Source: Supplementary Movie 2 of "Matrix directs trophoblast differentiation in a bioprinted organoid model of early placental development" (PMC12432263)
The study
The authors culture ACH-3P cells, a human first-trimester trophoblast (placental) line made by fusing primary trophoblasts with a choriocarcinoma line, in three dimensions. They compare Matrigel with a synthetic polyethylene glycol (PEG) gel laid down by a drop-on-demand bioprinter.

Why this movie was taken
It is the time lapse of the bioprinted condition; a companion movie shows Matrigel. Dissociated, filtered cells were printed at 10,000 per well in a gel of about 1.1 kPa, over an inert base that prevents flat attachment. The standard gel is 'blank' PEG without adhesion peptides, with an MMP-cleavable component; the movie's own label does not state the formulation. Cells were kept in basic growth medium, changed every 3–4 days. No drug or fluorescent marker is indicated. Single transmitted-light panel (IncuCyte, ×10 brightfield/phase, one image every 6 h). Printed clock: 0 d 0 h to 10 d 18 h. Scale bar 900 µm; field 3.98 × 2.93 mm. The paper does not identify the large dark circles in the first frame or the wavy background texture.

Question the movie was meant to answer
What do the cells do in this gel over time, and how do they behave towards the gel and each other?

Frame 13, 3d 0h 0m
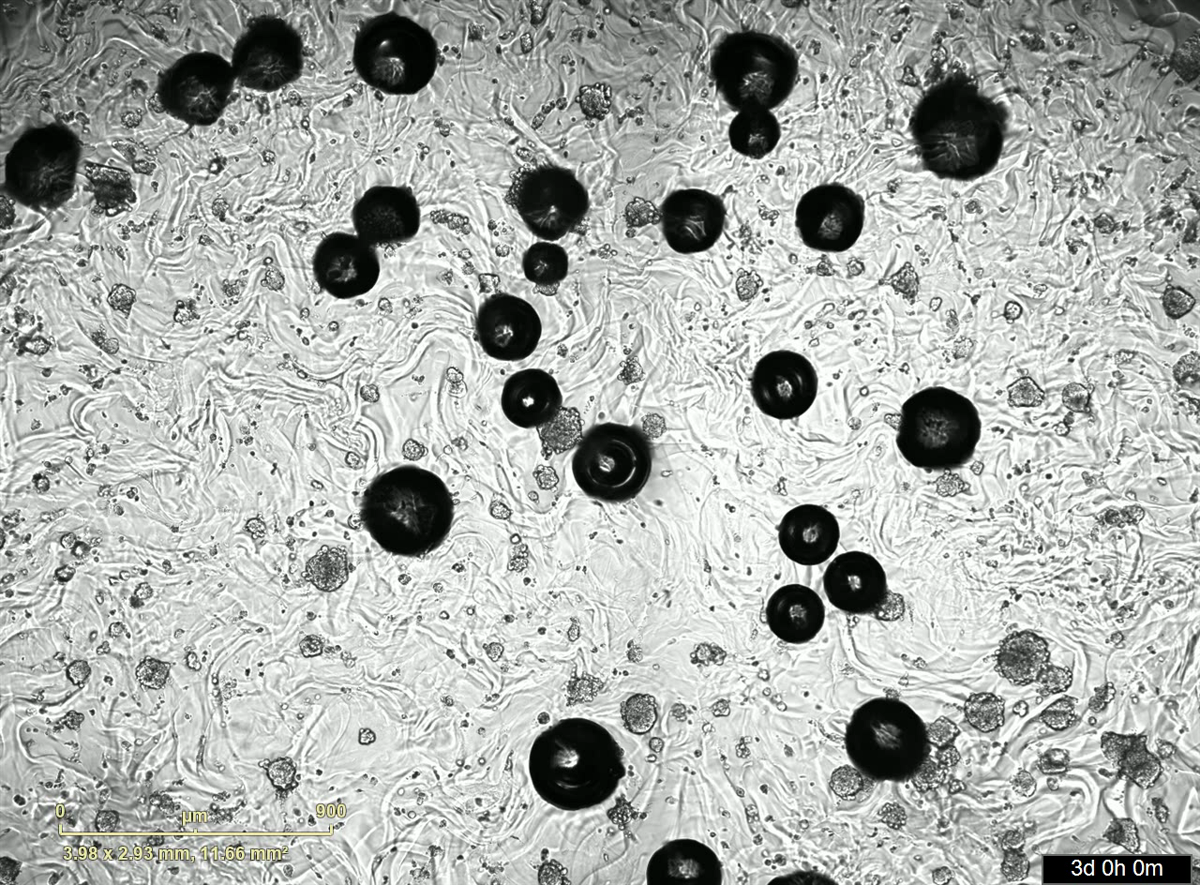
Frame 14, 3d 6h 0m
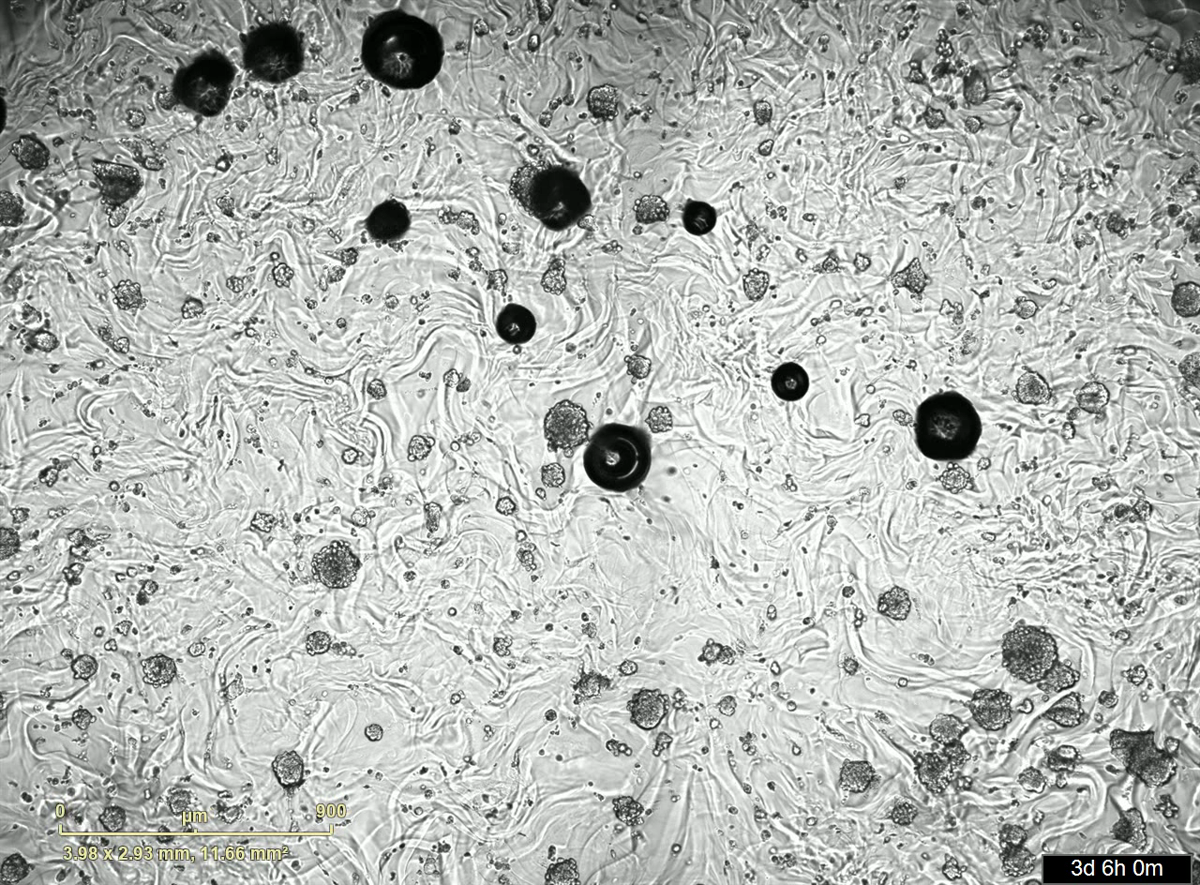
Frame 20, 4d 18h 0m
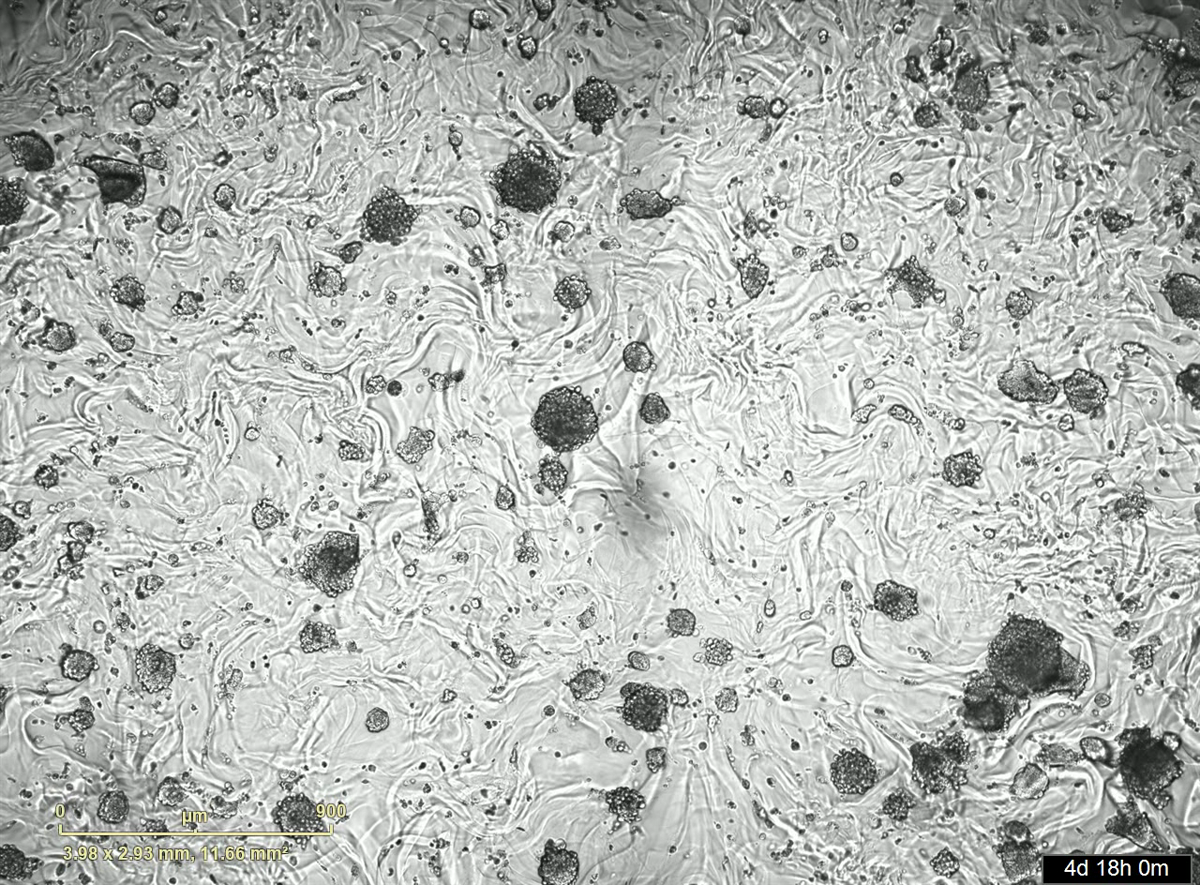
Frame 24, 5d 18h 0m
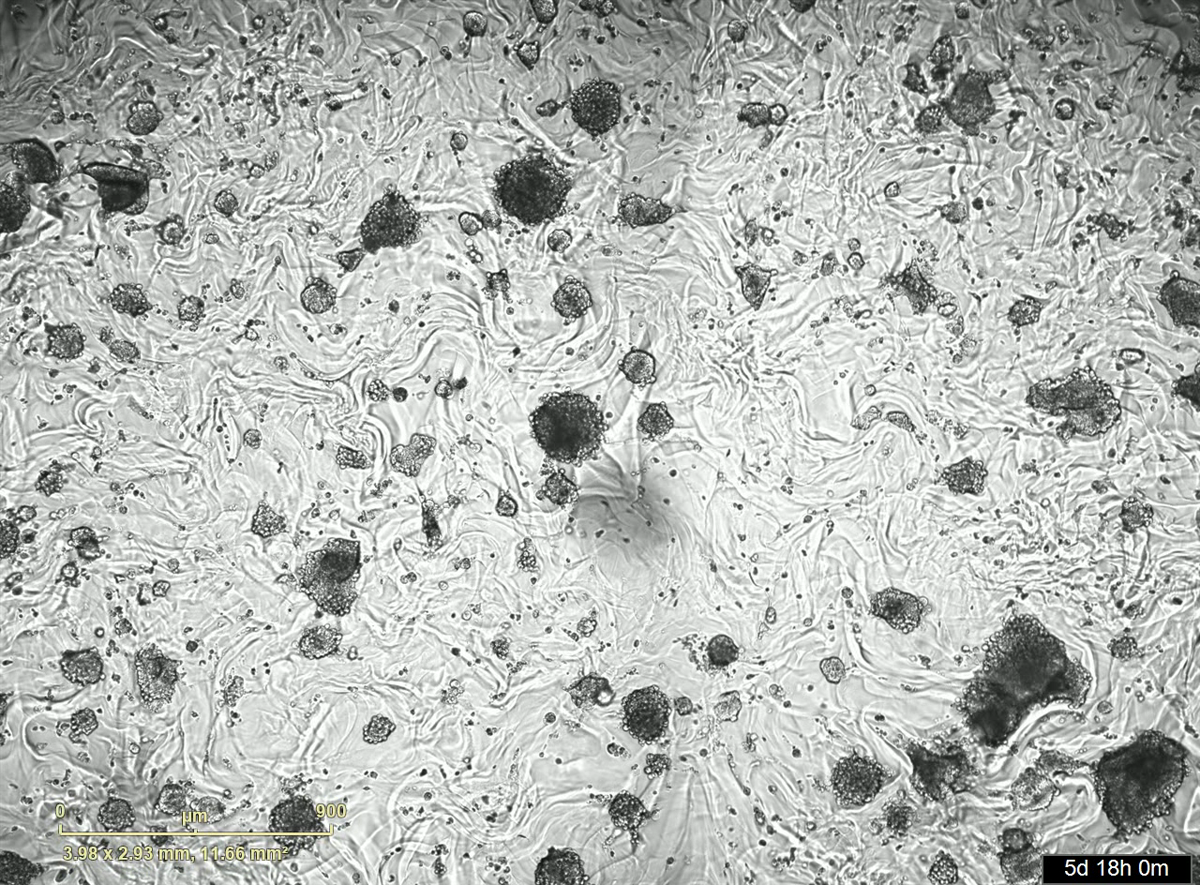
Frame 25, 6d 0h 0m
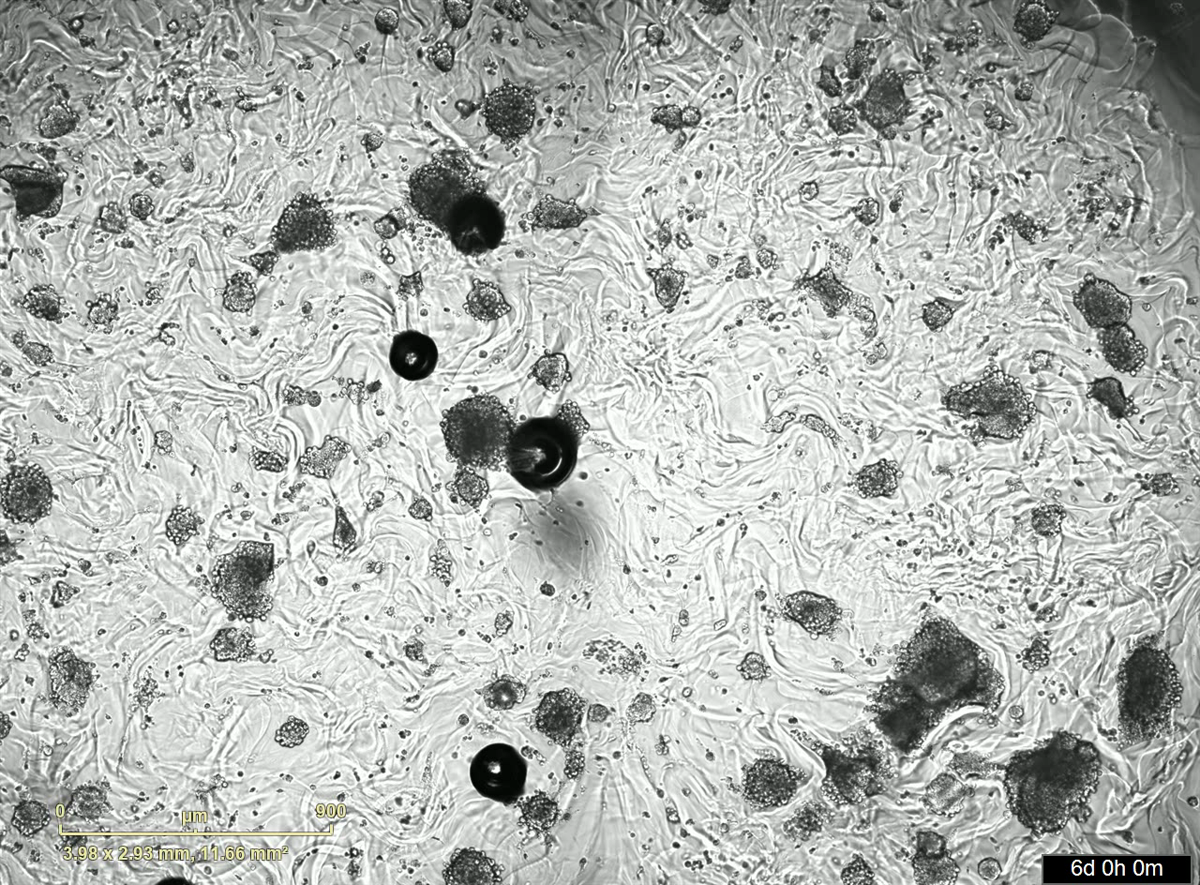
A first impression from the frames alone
Bubbles return to nearly the same places relative to fixed organoids in separate episodes at 3 d, 6 d and 10 d. Seen: after allowing for the field shifts, by eye, a bubble with a similar bright internal ring lies about 180-220 µm right of and slightly below the central aggregate in all three episodes. A site above-left of that aggregate recurs closely at 6 d and 10 d, with a bubble less exactly placed at 3 d. The far-right site recurs at 3 d and 10 d, and sites at the upper-central sphere and near the bottom recur at 3 d and 6 d. The time-zero bubbles do not obviously fit the same map. Inference: the gel or its surface has persistent pits, fluid pockets or hydrophobic patches that nucleate or trap gas, some beside growing tissue. The same pockets could explain why some bodies move freely while others are anchored. The notes treat bubble positions as incidental.

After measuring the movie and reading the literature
Bubbles reappear at some gel spots
In one bioprinted placental-cell well, air bubbles that appear briefly on days 3, 6 and 10, probably after feeding, return to 5 of the 25 spots they held on day 3, more often than chance, probably because a few fixed places in the well catch or seed gas.

Trophoblast cells printed in a PEG gel were fed every 3-4 days. In this single well, dark round bubbles are present at the start, appear suddenly again at 3, 6 and 10 d, and vanish within 6-12 h. The timing fits feeding, but feeds are not marked, so that link is inferred. No second bioprinted movie, cell-free print or depth stack exists, so cause and mechanism are untested.

Do bubbles return? Some do. After aligning frames on gel folds, 5 of the 25 sites at 3 d are reused; 20 are not. One, beside the central aggregate, returns in all three episodes within 5-15 px (16-50 µm), less than a bubble radius. A second matches within 4 px at 6 and 10 d and only loosely at 3 d. Three others recur once, within 7-18 px. All four 6 d bubbles lie within 35 px of a 3 d bubble, where 0.4-0.7 is expected (p at most 0.001), and three of five 10 d bubbles do (p 0.006-0.019). Leaving out the central site, the 3-to-6 d match stands (3 of 3, p=0.004), but the 10 d match is borderline (2 of 4, p=0.037; 0.12 at a stricter distance). Time-zero bubbles share no fully visible site with 3 d. The match is not camera-fixed, because the 6 d field was displaced by 80 px and the match vanishes unaligned.

What holds them? The central site overlies a bright gel facet visible without bubbles; that is one site. Bubbles swelling inside the imaged layer should push nearby folds outward. Around the 3 d bubbles they do not beyond 20 px, and an injected 1 px push would have been seen. Right at the rim there is 0.1-0.5 px of apparent outward shift, from optics or a slight real push. The 6 and 10 d tests are weak. I favour capture or seeding at a surface; the gel surface is only one candidate, and plate or inert base is not excluded. Hydrophobic patches, pits and fluid pockets are unshown. The proposed link to free or anchored organoids finds no support.

The Matrigel well has no such bubbles (0 of 1). The paper's text, relevant figures, supplement text and reviews do not mention it. The nearest opened paper, PMC5559548, shows fixed bubble-producing spots on blood vessels. New here is only the setting: a modest physical curiosity, and a caution that an organoid may meet the same bubble more than once.

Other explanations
1. Chance (about 3%): against, four nulls reject it, and 3 d to 6 d survives removal of the central site, p=0.004. For: 10 d recurrence without the central site is borderline (p 0.037-0.12 to 3 d).
2. Camera or optics (<2%): against, frame 25 is shifted about 80 px and the match disappears without alignment.
3. Fixed features of plate, inert base or well rather than gel (about 25%): not excluded, gel and plate shift together. Partly against: time-zero sites differ.
4. Same pipetting position each feed (about 10% as whole cause): fits central clustering; density-resampled and 100-px jitter nulls reject loose clustering and several matches are 4-7 px.
5. Unseen gas residue re-inflates (about 25%, one version of the best explanation): no remnant detected in frames 15, 26, 42, but residue may be below resolution.
6. Organoids make or hold the gas (about 5%): central and upper sites abut tissue; above-left and bottom are on bare gel. Distance to tissue was not tested against chance.

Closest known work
Nearest opened: PMC5559548. Decompression bubbles arise at definite 'active hydrophobic spots' on blood vessels. Same: discrete fixed sites yield bubbles. Differs: pressure-driven, vessel lining, no gel culture, no feeding episodes.
PMC5524813 (opened): bubbles in cell-laden collagen after decompression depend on dissolved oxygen rather than cell surfaces. No return to the same sites in passages read.
PMC11225764 (opened): limited nucleation sites, and trapped bubbles seeding later gas, in a porous chip.
PMC5746571 (opened): collagen phantoms; cites preferential nucleation sites on tissue surfaces. PMC6930933 (opened, no matching passage).
PMC9964747 (abstract only): gas bubbles form easily in warm cell-culture reagents.
Left as new: reuse of 5 of 25 registered bubble sites over a week in one PEG organoid well. Not found in ten or fewer searches of open papers.

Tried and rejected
Camera-fixed artefact: rejected. Time-zero bubbles as the same map: 0 of 25 match, apart from one truncated edge disc. Strong inflation inside the imaged gel layer: rejected for 3 d bubbles, with an injected positive control; a 0.5-1 px push at the rim is not excluded, and 6 d and 10 d are underpowered. Gel damage under bubbles: NCC inside v outside 0.75/0.73 (3 d), 0.82/0.78 (6 d), 0.59/0.75 (10 d); p 0.68, 0.65, 0.24. The 10 d value is lower in the direction of change but n=4 and tissue covers two sites. Recurring sites being longest-lived: 4 of 5 v 6 of 20 last to frame 14, p=0.12, not established. Offset scan: for 25 to 13 only 4 of 961 offsets, zero included, give 3 matches within 20 px; for 41 to 13, 37 of 961 equal or beat zero. A slow first displacement script returned nothing.

